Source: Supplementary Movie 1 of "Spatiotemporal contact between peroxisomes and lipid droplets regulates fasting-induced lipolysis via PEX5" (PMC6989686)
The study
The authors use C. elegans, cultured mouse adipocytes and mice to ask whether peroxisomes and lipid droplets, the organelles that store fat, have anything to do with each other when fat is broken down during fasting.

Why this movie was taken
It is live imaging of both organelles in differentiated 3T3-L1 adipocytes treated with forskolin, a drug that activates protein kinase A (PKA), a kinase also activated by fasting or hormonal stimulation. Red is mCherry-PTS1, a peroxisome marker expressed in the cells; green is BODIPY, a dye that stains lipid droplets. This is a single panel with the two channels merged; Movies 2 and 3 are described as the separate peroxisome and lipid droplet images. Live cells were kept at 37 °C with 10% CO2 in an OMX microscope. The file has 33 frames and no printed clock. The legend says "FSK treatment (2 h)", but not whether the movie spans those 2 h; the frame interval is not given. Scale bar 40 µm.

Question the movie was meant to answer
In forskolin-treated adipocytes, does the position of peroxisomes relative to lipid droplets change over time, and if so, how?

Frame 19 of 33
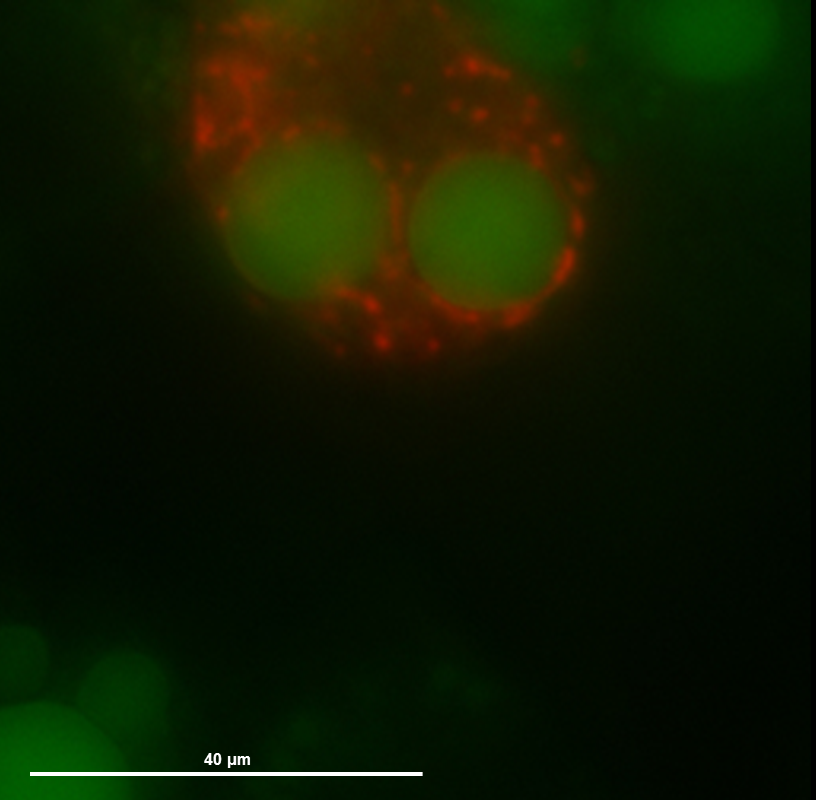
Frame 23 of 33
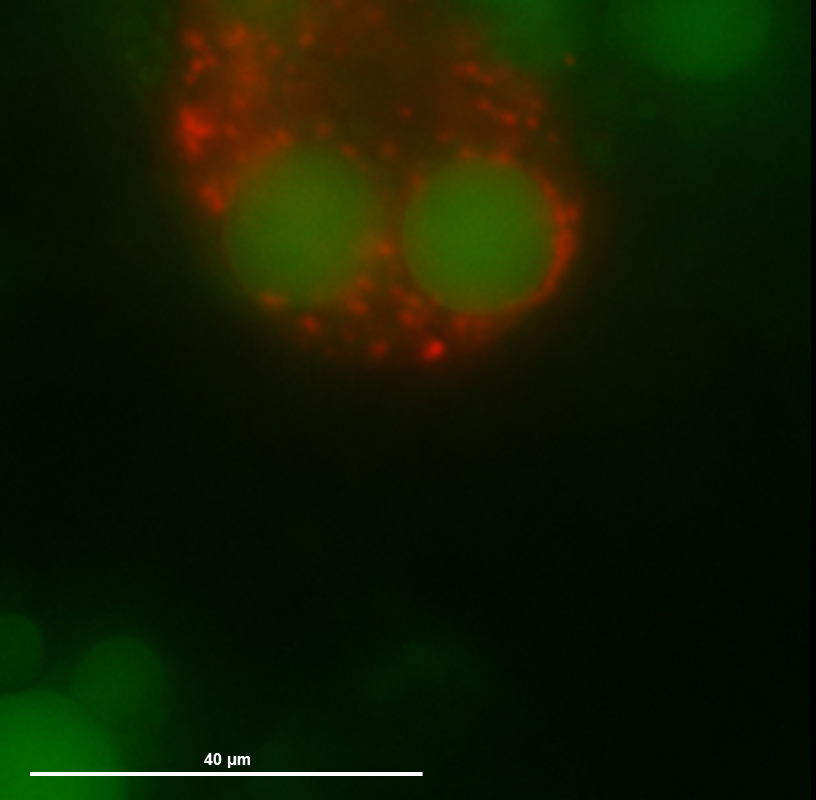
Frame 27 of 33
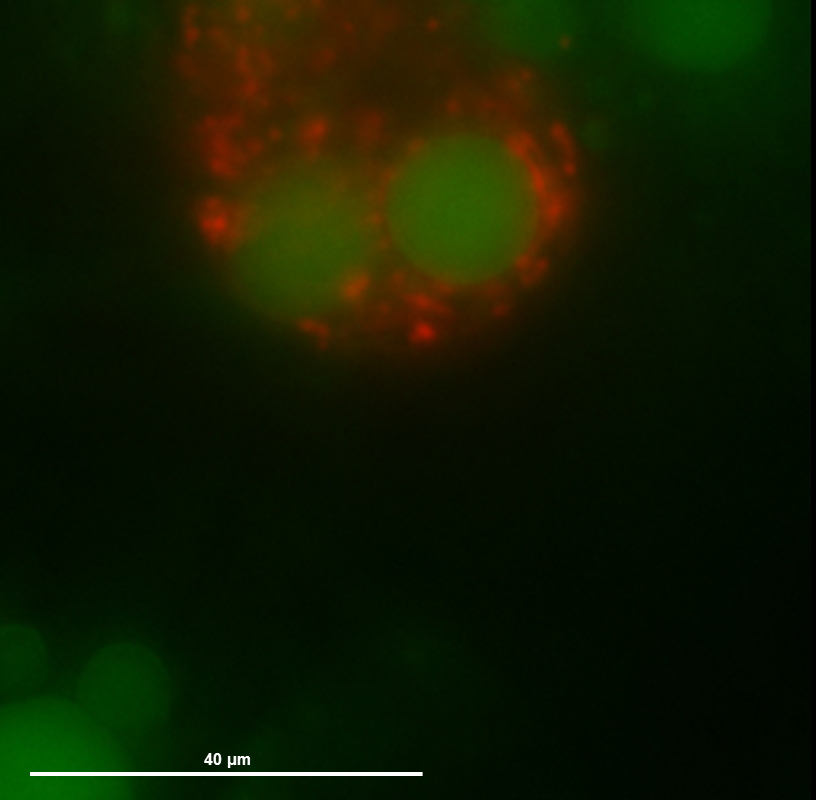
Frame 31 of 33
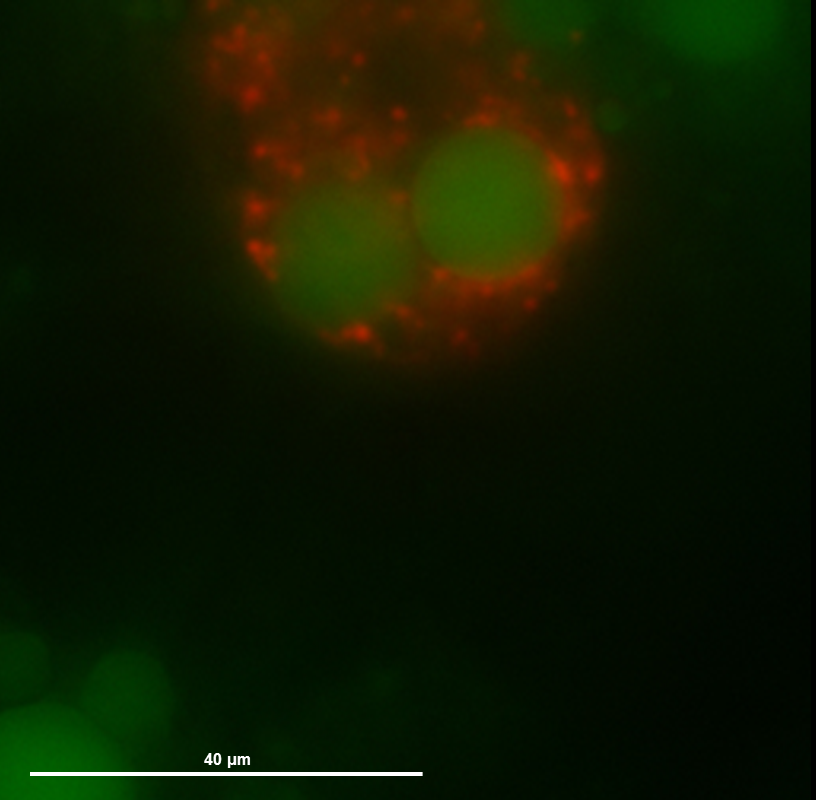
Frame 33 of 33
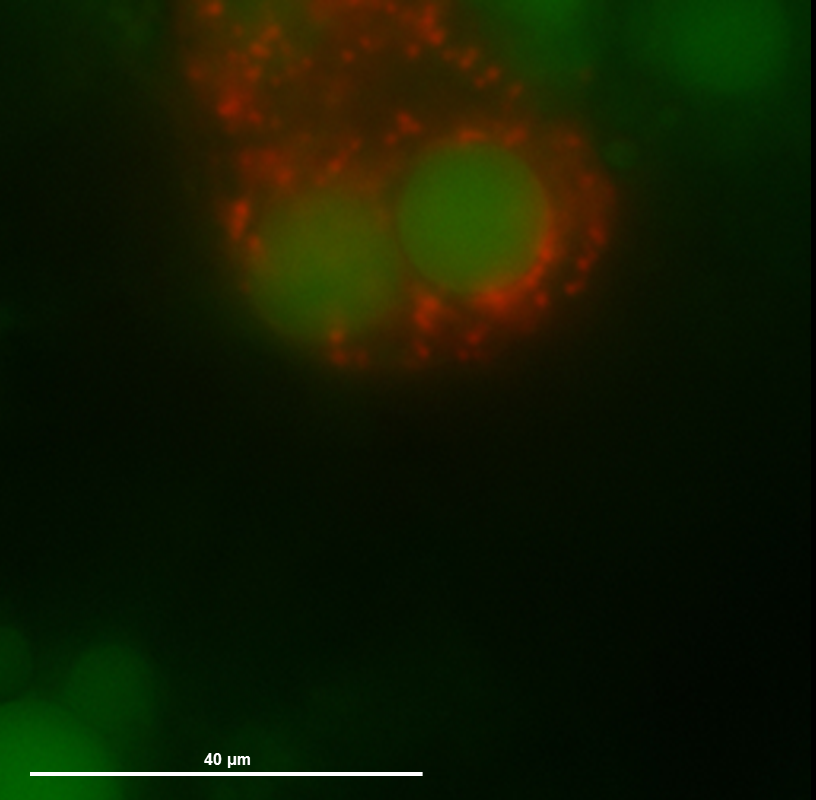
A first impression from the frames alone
Peroxisomes separate into a droplet-following strand and a cell-edge strand as the rim widens. Seen: one condensed outer band at frames 24-25 becomes an inner row beside the droplet and a second strand nearer the cell edge, while the rim widens. Inference: pulling the two surfaces apart acts as a natural test of crowding. Peroxisomes that stay with fat may be tethered or held locally, and those left behind may be free or attached to the cortex. Membrane contact is not resolved.

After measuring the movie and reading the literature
Peroxisomes lie in two rows as gap widens
In one drug-treated fat cell, peroxisomes form a row against a fat droplet and another near the cell edge in the last 2 of 33 frames, as the gap between the two widens; the cell's contents turn at the same time, so this single-plane movie cannot show which peroxisomes are attached to fat.

The tests that would decide this finding cannot be run here: there is no z-stack, no followed peroxisome, no tether loss, no untreated cell and no second recording. What follows concerns one droplet in one cell.

Fat droplets press an adipocyte's cytoplasm into a thin shell below the cell edge, where peroxisomes must fit. The first reader saw one band beside the lower right droplet separate into a droplet row and an edge row as that shell widened, and took it as a natural test of attachment.

The widening is real. Unwrapping the separate red movie around the fitted droplet, the shell is 3.6 um at frame 22 and 6.3 um at frame 33, with a dip at 31. Two clear rows appear in 2 of the 9 claimed frames, 32 and 33, with 13 inner, 4 middle and 13 outer puncta. Frames 28-30 show a broad patch. Against a purely late event, frames 1, 3 and 9 also hold more outer than middle puncta, on small counts, and one edge threshold weakens the late result.

The band was not shared out. Signal near the droplet is kept, 228k to 237k, while signal farther out rises from 345k to 895k. The first number favours a held population. The second says that the outer peroxisomes came from elsewhere or from another focal plane. No peroxisome can be followed, since the inner pattern at frames 32 and 33 is no more alike than in unrelated frames.

The cell's contents turn meanwhile. The line joining the droplets swings by over 20 degrees, and the left droplet shrinks and blurs while the right stays sharp. I infer an out-of-plane turn as the likeliest source of the change. Against this, the left droplet was already blurred at frame 22, and its own rim does not widen. The strong link between shell width and the near-droplet share of signal is partly built into the measure. Enrichment at the droplet is 1.28-1.55 in all 33 frames, with a rise over the first 23 that geometry need not explain.

The paper reports approach to droplets. Its 120 min panel resembles frame 23 by eye, near the narrowest shell, so the widening appears to come after it. Figures 1-3 already show peroxisomes on and off droplets in fixed cells. What is left as new is a description of one cell. Its practical use is a caution: apparent gathering at this droplet in single images changes with shell width.

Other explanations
1. A droplet-held and a free or cortical population revealed by the widening (first reader). About 15%. For: near-droplet red is kept (228k to 237k) as the rim widens. Against: outer red is added, not left behind; broad patch at 28-30; inner pattern lost at 32-33; no tracks. Untested: tethering, cortical attachment.
2. Crowding only: a narrow rim presses peroxisomes into a line and they relax into space. About 12%. For: single band at the narrowest rim. Against: enrichment above 1.28 at every width; near red does not fall when space opens.
3. Active transport to the cell edge or from elsewhere. About 10%. For: outer red rises with window total flat. Against: no directed tracks; left rim unchanged.
4. Processing artefact. About 3%. Positions are taken relative to the droplet in each frame. Background droplet shift is 3 px or less at 24-30, but up to 8 px at 31-32 and 14 px at 33, so the key frames do have drift or sample motion; that moves droplet and rim together and cannot alone make two rows. Red mean is stable over 24-33.

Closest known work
PMC6989686 (source, opened): nearest. Same cell and markers; reports peroxisomes approaching droplets under forskolin, and fixed cells where about 30-42% of peroxisome signal colocalises with droplets under isoproterenol (read by eye from Figs. 1h, 2b, 2e, 2h), so on- and off-droplet peroxisomes are already implied. Left as new: only the description of the rim widening with two rows, in 2 frames of 1 cell.
PMC7344225 (review, opened in passages): M1 Spastin-ABCD1 and PEX5-ATGL at droplet contacts; EM juxtaposition of peroxisomes to plasma membrane. Both locations known; no rim widening.
PMC7659723 (opened in passages): Pex3-Inp1 holds a subset of yeast peroxisomes at the plasma membrane. Cortical subset with tested tether; yeast.
PMC7967230 (review, opened in passages): droplet-peroxisome associations.
PMC12238565 (abstract only): Pex3 and peroxisome-droplet contacts in yeast.
PMC6683741: tried, not in the open collection, not read.
7 searches found no paper on rim widening as a separation test; absence is weak evidence.

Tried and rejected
Phase-correlation registration gave zeros on most axes and was replaced by template matching. Two-peak counting per angle found at most 37% of angles two-peaked (frame 33), 0-6% at 18-26, and 2-15% at most frames 1-13, so early frames are not free of double rows. Angle-averaged profiles show a second peak clearly only at 33. Uniform-null p values were set aside. The width-share correlation was downgraded because it is partly built in. A second-droplet comparison was added; it showed no widening, so it cannot test separation. Frame dating is by eye with uneven intervals (about 4.6-7.5 min), so no rates are given.

